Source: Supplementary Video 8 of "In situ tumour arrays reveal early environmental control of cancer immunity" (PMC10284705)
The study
The authors seed fluorescent mouse tumour cells into arrays of laser-made pores in the skin of the mouse ear, follow the many small tumours by live imaging, and compare neighbouring tumours that differ in where T cells are found.

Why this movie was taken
It is one example from a comparison of tumour-cell calcium between tumours of different immune class. This one was classed as immune-inflamed, meaning T cells are present in the tumour core. The tumour is made of KPP mouse pancreatic cancer cells carrying the calcium sensor GCaMP6 (green, brighter when calcium rises; used as a readout of T cell attack). The host lacks its own T cells (nude in the caption, RAG2-deficient in the methods) and received tdTomato T cells (red). The thin outline with grey fill is probably the tumour surface segmented from the blue tumour marker mTagBFP2. Live epifluorescence, single panel, no clock. The methods give one image per minute for 60-70 min; the file has 287 frames, so the time per movie frame is uncertain. Scale bar 100 µm.

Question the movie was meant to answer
Does the calcium signal in the tumour cells change over time, where, and how does this relate to where the T cells are?

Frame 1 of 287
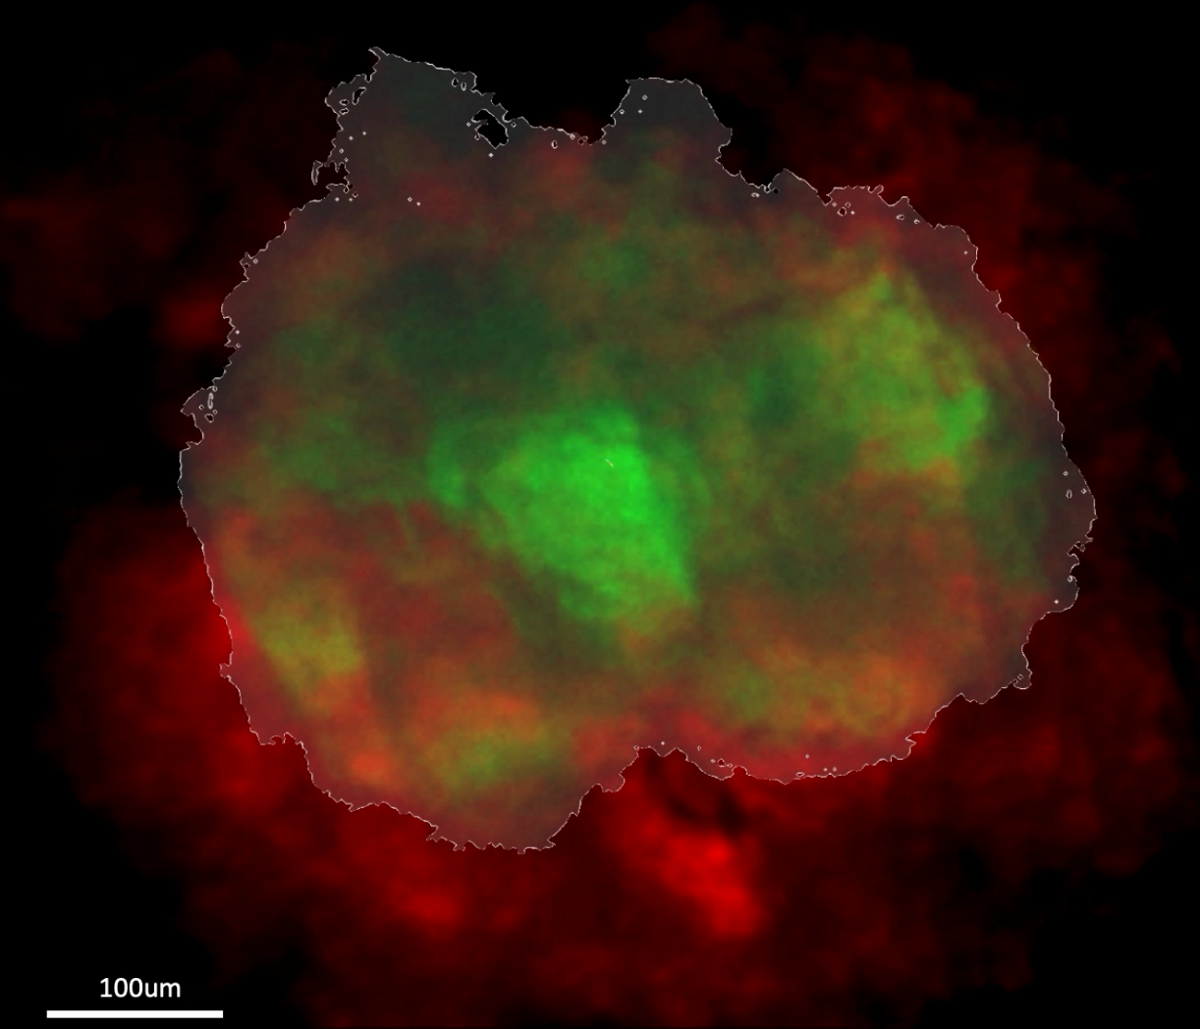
This is a small pancreatic tumour, about 0.5 mm across, growing in a skin pore of a mouse ear and infiltrated by transferred T cells, the only T cells this host has. When a cytotoxic T cell recognises a tumour cell, it releases perforin at the contact. Perforin opens pores in the tumour cell's membrane, calcium floods in, and GCaMP6 should brighten; in other work such calcium rises accompany sublethal as well as lethal hits. Tumour cells also raise calcium for other reasons, such as ATP from damaged neighbours, so the movie asks whether the signal changes where T cells are.

At the start, tdTomato T cells form a dense cuff along one side of the tumour and extend across that margin inward, consistent with the inflamed class. GCaMP6 signal is uneven: the strongest patch, roughly 150 µm long, lies in the core where T cell signal is comparatively weak, while dimmer patches near the margins overlap with T cells. Because epifluorescence sums signal through depth, overlap does not show contact. One frame also cannot separate high calcium from more sensor or more tumour cells in that patch; only changes over time can. Single cells are not resolved, so attack is not yet demonstrated.

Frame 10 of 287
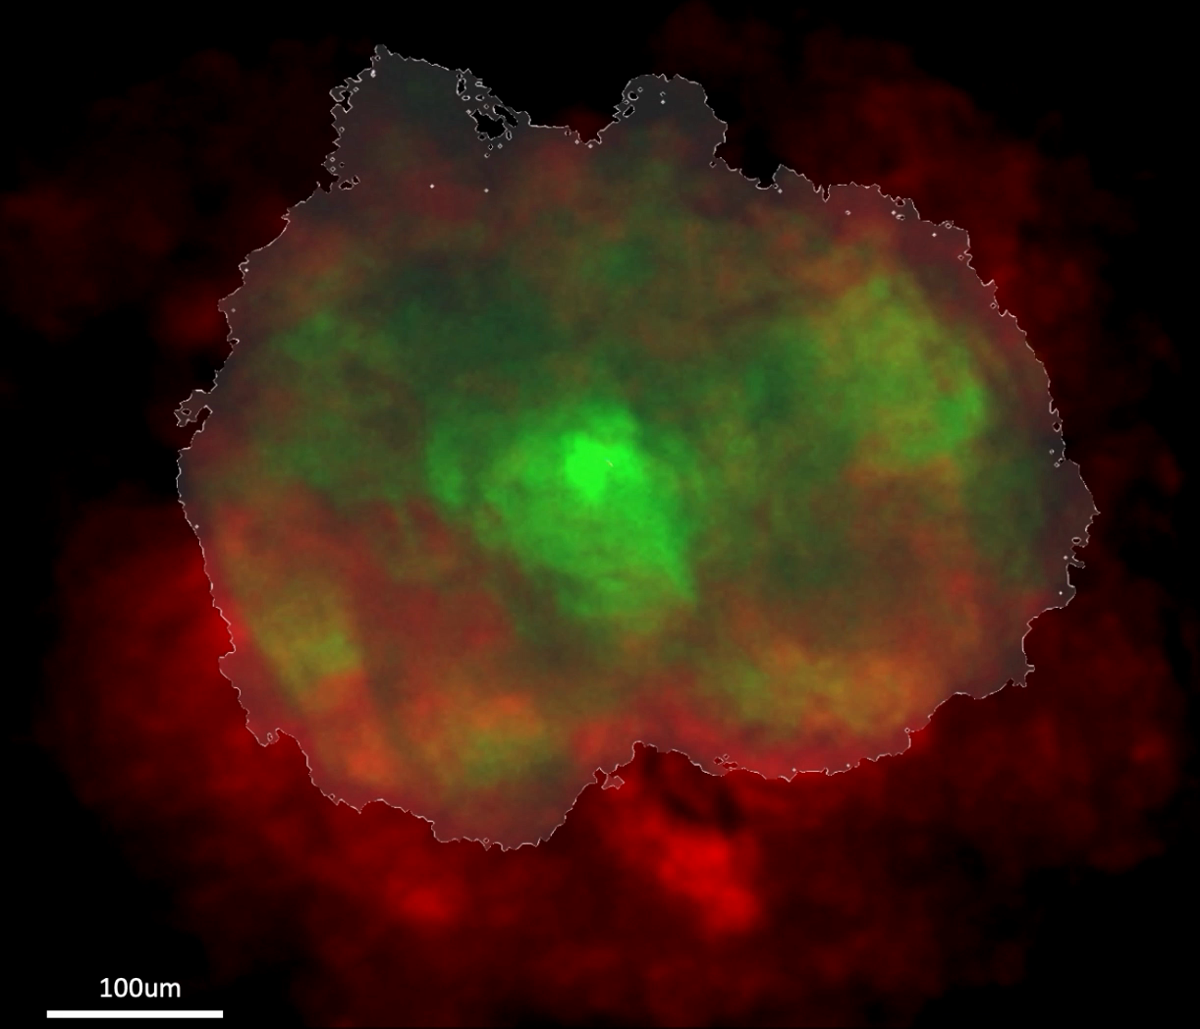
A group of tumour cells in the core has probably raised its cytosolic calcium. Within the patch that was already strongest, GCaMP6 brightens in a focus about 35-45 µm across, in two steps, by frame 6 and again by this frame, while the rest of the patch changes little. New sensor or cell growth would be too slow to explain this, and a focus shift should have altered the surroundings too. The focus could be a few neighbouring cells, or fewer cells blurred by scattered light.

A second rise, by about a third, appears at frame 6 in T cell-rich tissue along the margin below the flank and has mostly faded again, as a brief calcium transient would. A broad, weak rise also spreads over T cell-poor tissue on the far side of the core, too diffuse to assign to cells.

The tdTomato T cell distribution barely changes, and no T cells visibly gather at the core focus, which lies in some of the weakest T cell signal in the tumour. Perforin from a few T cells there is possible, since dim or deep T cells could be missed, but spontaneous signalling or ATP from an injured neighbour fits equally well. Whether the signal recovers or persists will help separate a transient from lasting damage.

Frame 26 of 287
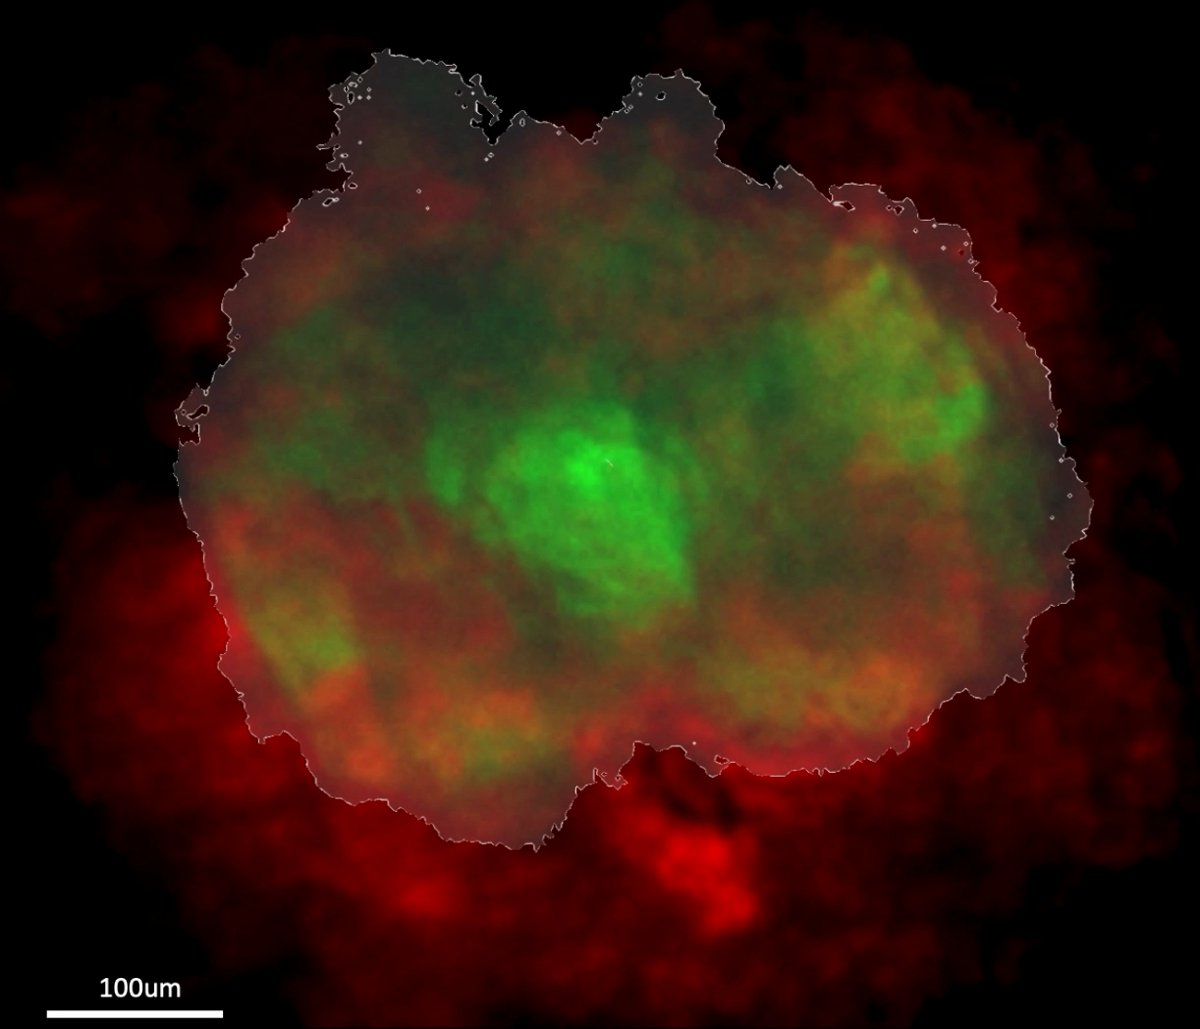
The tumour cells at the core focus are bringing their calcium back down. GCaMP6 there stays at its peak through frame 18, the bright area shrinks from frame 19, and by frame 26 roughly a quarter of the rise is left, while the surrounding patch loses only a few per cent. A plateau followed by a fall fits calcium entry or release that stops, after which membrane and ER pumps clear the cytosol. The rise has now spanned four successive recorded images, probably several minutes, longer than perforin events recorded in cultured melanoma cells (median 30 s, PMC8410835), so one such hit to one cell explains it less well. A lysed cell leaking its sensor would also fade, and signal from cells above and below would hide the loss. Recovery therefore does not prove survival, and several sublethal hits remain possible.

A second, smaller rise starts at frame 19 in tumour cells of the flank patch near the margin, where T cell signal overlaps, and is already weakening. The tdTomato T cells keep essentially the same distribution, so neither event follows a visible influx. So far the calcium rises are local and asynchronous, with no spreading wave, and occur in both T cell-poor and T cell-rich areas.

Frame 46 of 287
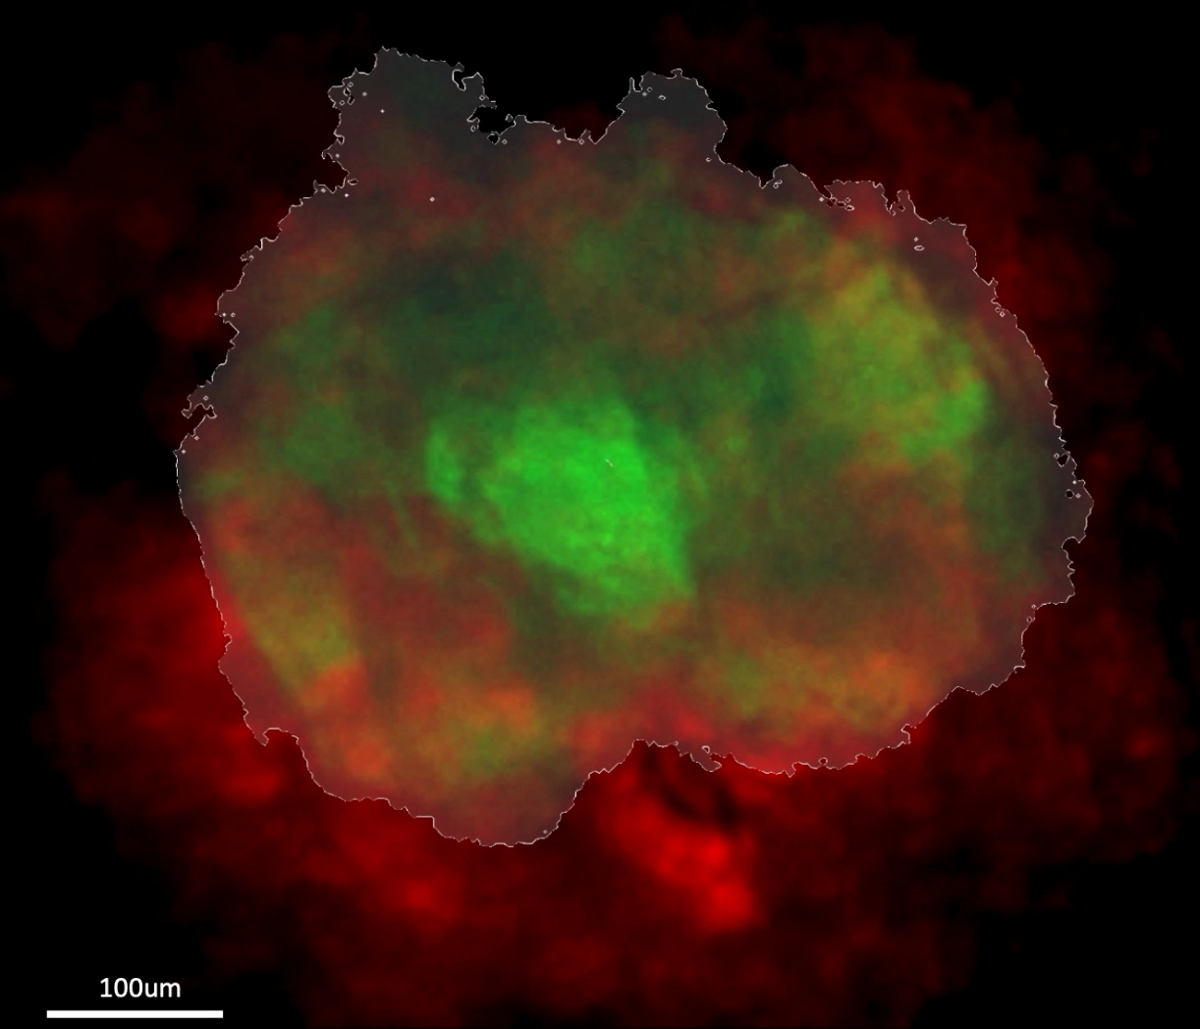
The core tumour cells complete their calcium recovery, and a second core group fires. The remainder of the first focus holds through frame 34 and has merged into the surrounding patch from frame 35. It leaves no dark gap, but signal summed through depth could hide a lost cell, so survival remains unproven.

At frame 42, tumour cells about 60 µm away within the same core patch brighten by roughly a quarter in a focus about 30 µm across. By frame 46 they have begun to fade as cells next to them, and a narrow cluster at the patch edge, rise in turn. One group following another would suit a signal such as ATP or gap-junction coupling between neighbours, but independent firing of excitable cells would look the same at this sampling. A slight focus shift could add to the edge rise, though it explains poorly a focus that brightens while the rest of the core does not.

A separate rise appears by frame 46 at the flank patch's edge.

The tdTomato T cells keep their broad distribution without gathering at any core site, so a link to T cell attack is still unsupported.

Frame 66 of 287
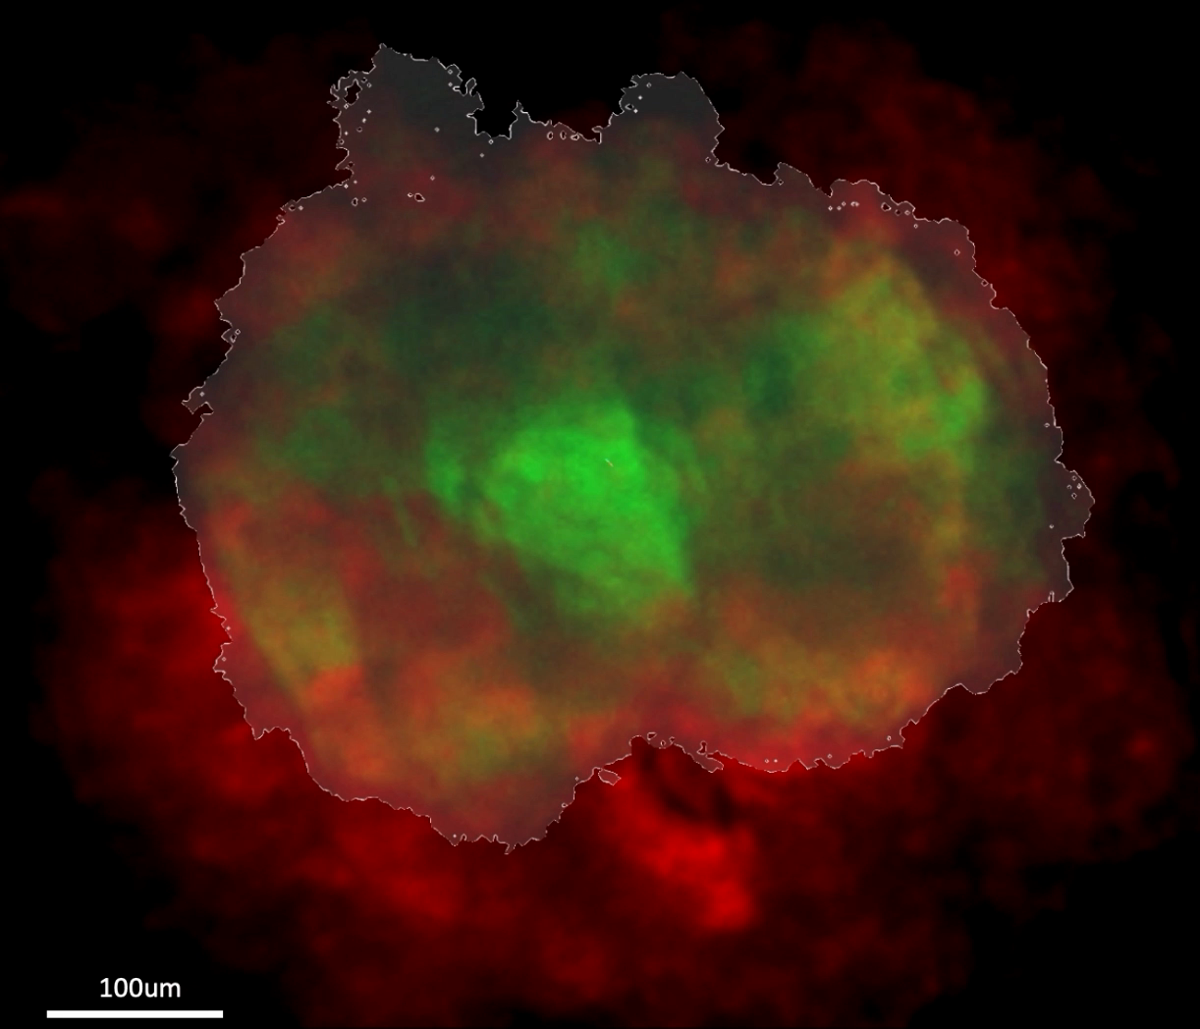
A new group of tumour cells, between the core patch and the margin opposite the cuff, fires a brief calcium transient. GCaMP6 there rises faintly at frame 54, brightens sharply at frame 62 in a focus about 30 µm across, and is nearly gone by frame 66. Calcium entry or release that builds and then stops, followed by pumping, would give this course. The faint first step could be one cell leading its neighbours, or a slow onset in the same cells; perforin hits or spontaneous release could both start it.

The cluster at the core patch edge does not simply stay raised. Its rise grows at frame 54 to about a third above its earlier level and extends across that half of the core, eases at frame 62 and is nearly over by frame 66. Texture sharpens somewhat at frame 54, but the rise is confined to one side of the core, so a focus shift is not enough to explain it.

Below the flank patch, where T cell signal is strong, tumour cells brighten weakly from frame 54 and clearly by frame 66, over about 25-35 µm. This site suits a perforin hit better than the first two, yet no T cells visibly gather at any of the three.

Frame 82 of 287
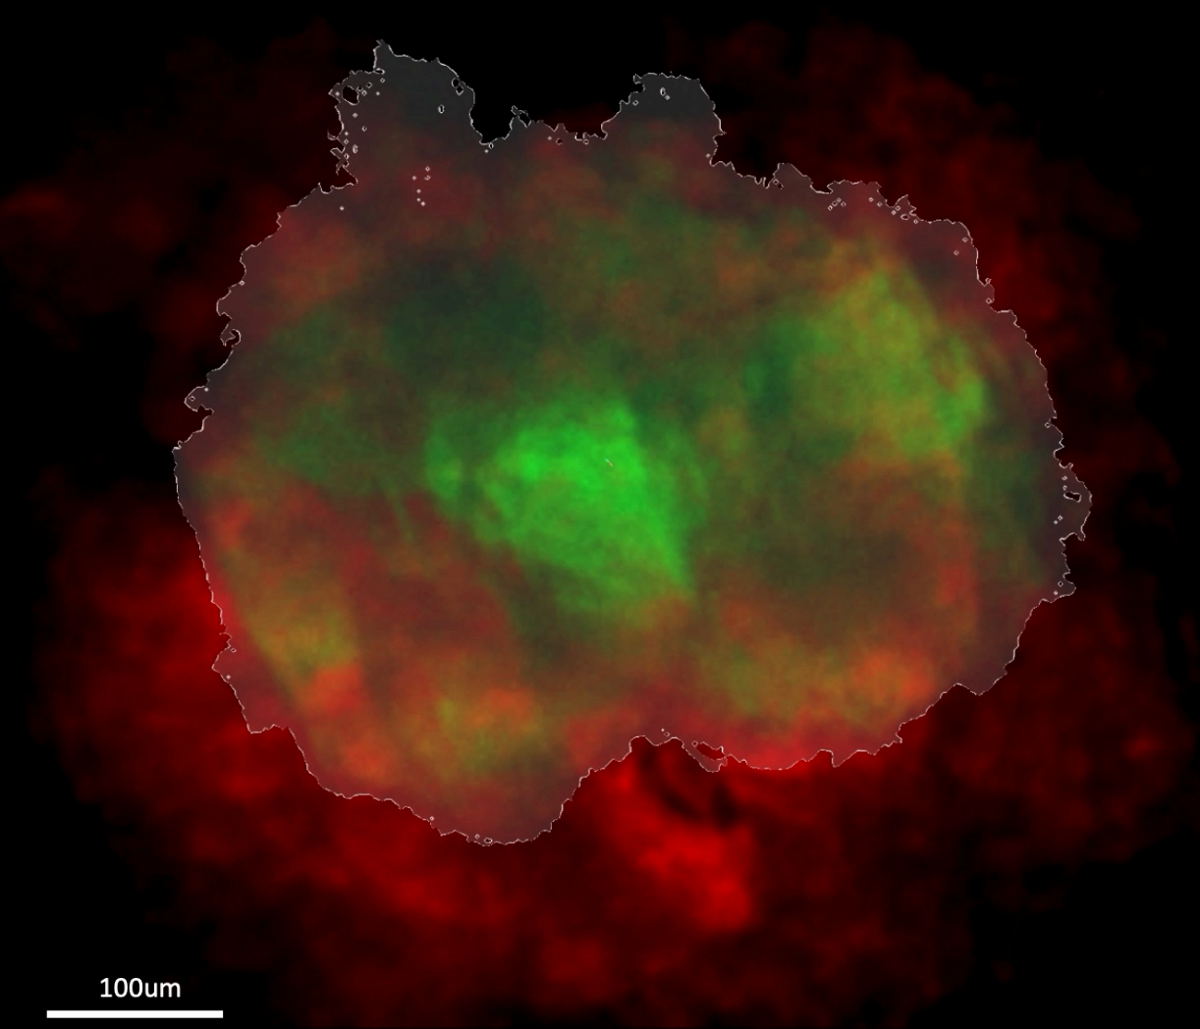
A tumour cell in the T cell-rich margin probably raises its calcium. A new GCaMP6 focus about 15 µm across, roughly one cell wide, appears at frame 74, holds through frame 81 and still keeps more than half of its rise at frame 82. Its sharpness suggests a cell near the plane of focus. It therefore spans at least two recorded images, probably a minute or more.

A patch of tdTomato T cells lies about 35 µm away, and T cell signal at the focus itself is among the strongest in the tumour. That patch was already there and hardly changes as the cell fires, so no arrival marks the event. The location makes it the best candidate so far for a perforin hit, from which calcium would be cleared once the membrane is repaired. However, T cell contact is not resolved, and spontaneous signalling also fits.

Below the flank patch, the tumour cells that had brightened by frame 66 stay raised through frame 73, then fall back to their earlier level by frame 82. The transient between core and margin also finishes fading. The core patch keeps its high level, without a new strong focal rise.

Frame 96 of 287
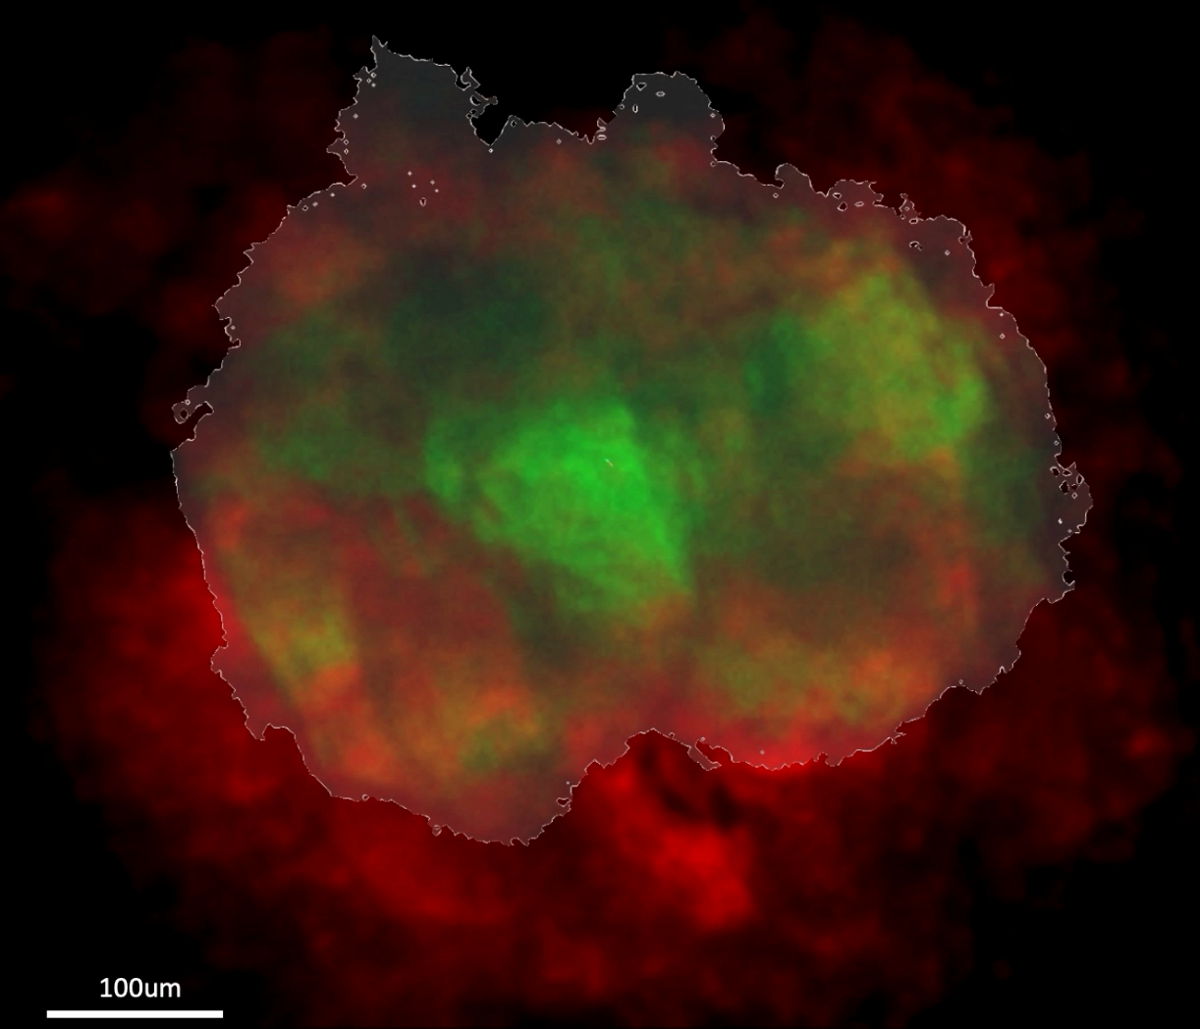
The tumour has a quiet interval: no new calcium transient appears, so these events remain sparse and separate. The single cell in the T cell-rich margin finishes its own, its GCaMP6 focus fading to near the earlier level by frame 91. Slow clearance after calcium entry stops fits, although loss of sensor from a dying cell would also look like this.

A neighbouring patch of tumour cells in the same lobe looks more distinct by frame 91, but its GCaMP6 does not rise; the overlying tdTomato signal weakens slightly. T cells shifting away or in depth have probably just uncovered steady sensor, so this gives no evidence of a second hit.

Cells in the part of the core that had been more active also dim by about a tenth from frame 82 to frame 91 and stay lower. They may be returning to rest after the earlier rises, but fine texture softens as well, so some focus change probably contributes.

The tdTomato T cells elsewhere hold their distribution. Long-lasting T cell presence at the margin is thus not matched here by continuous, widespread calcium firing.

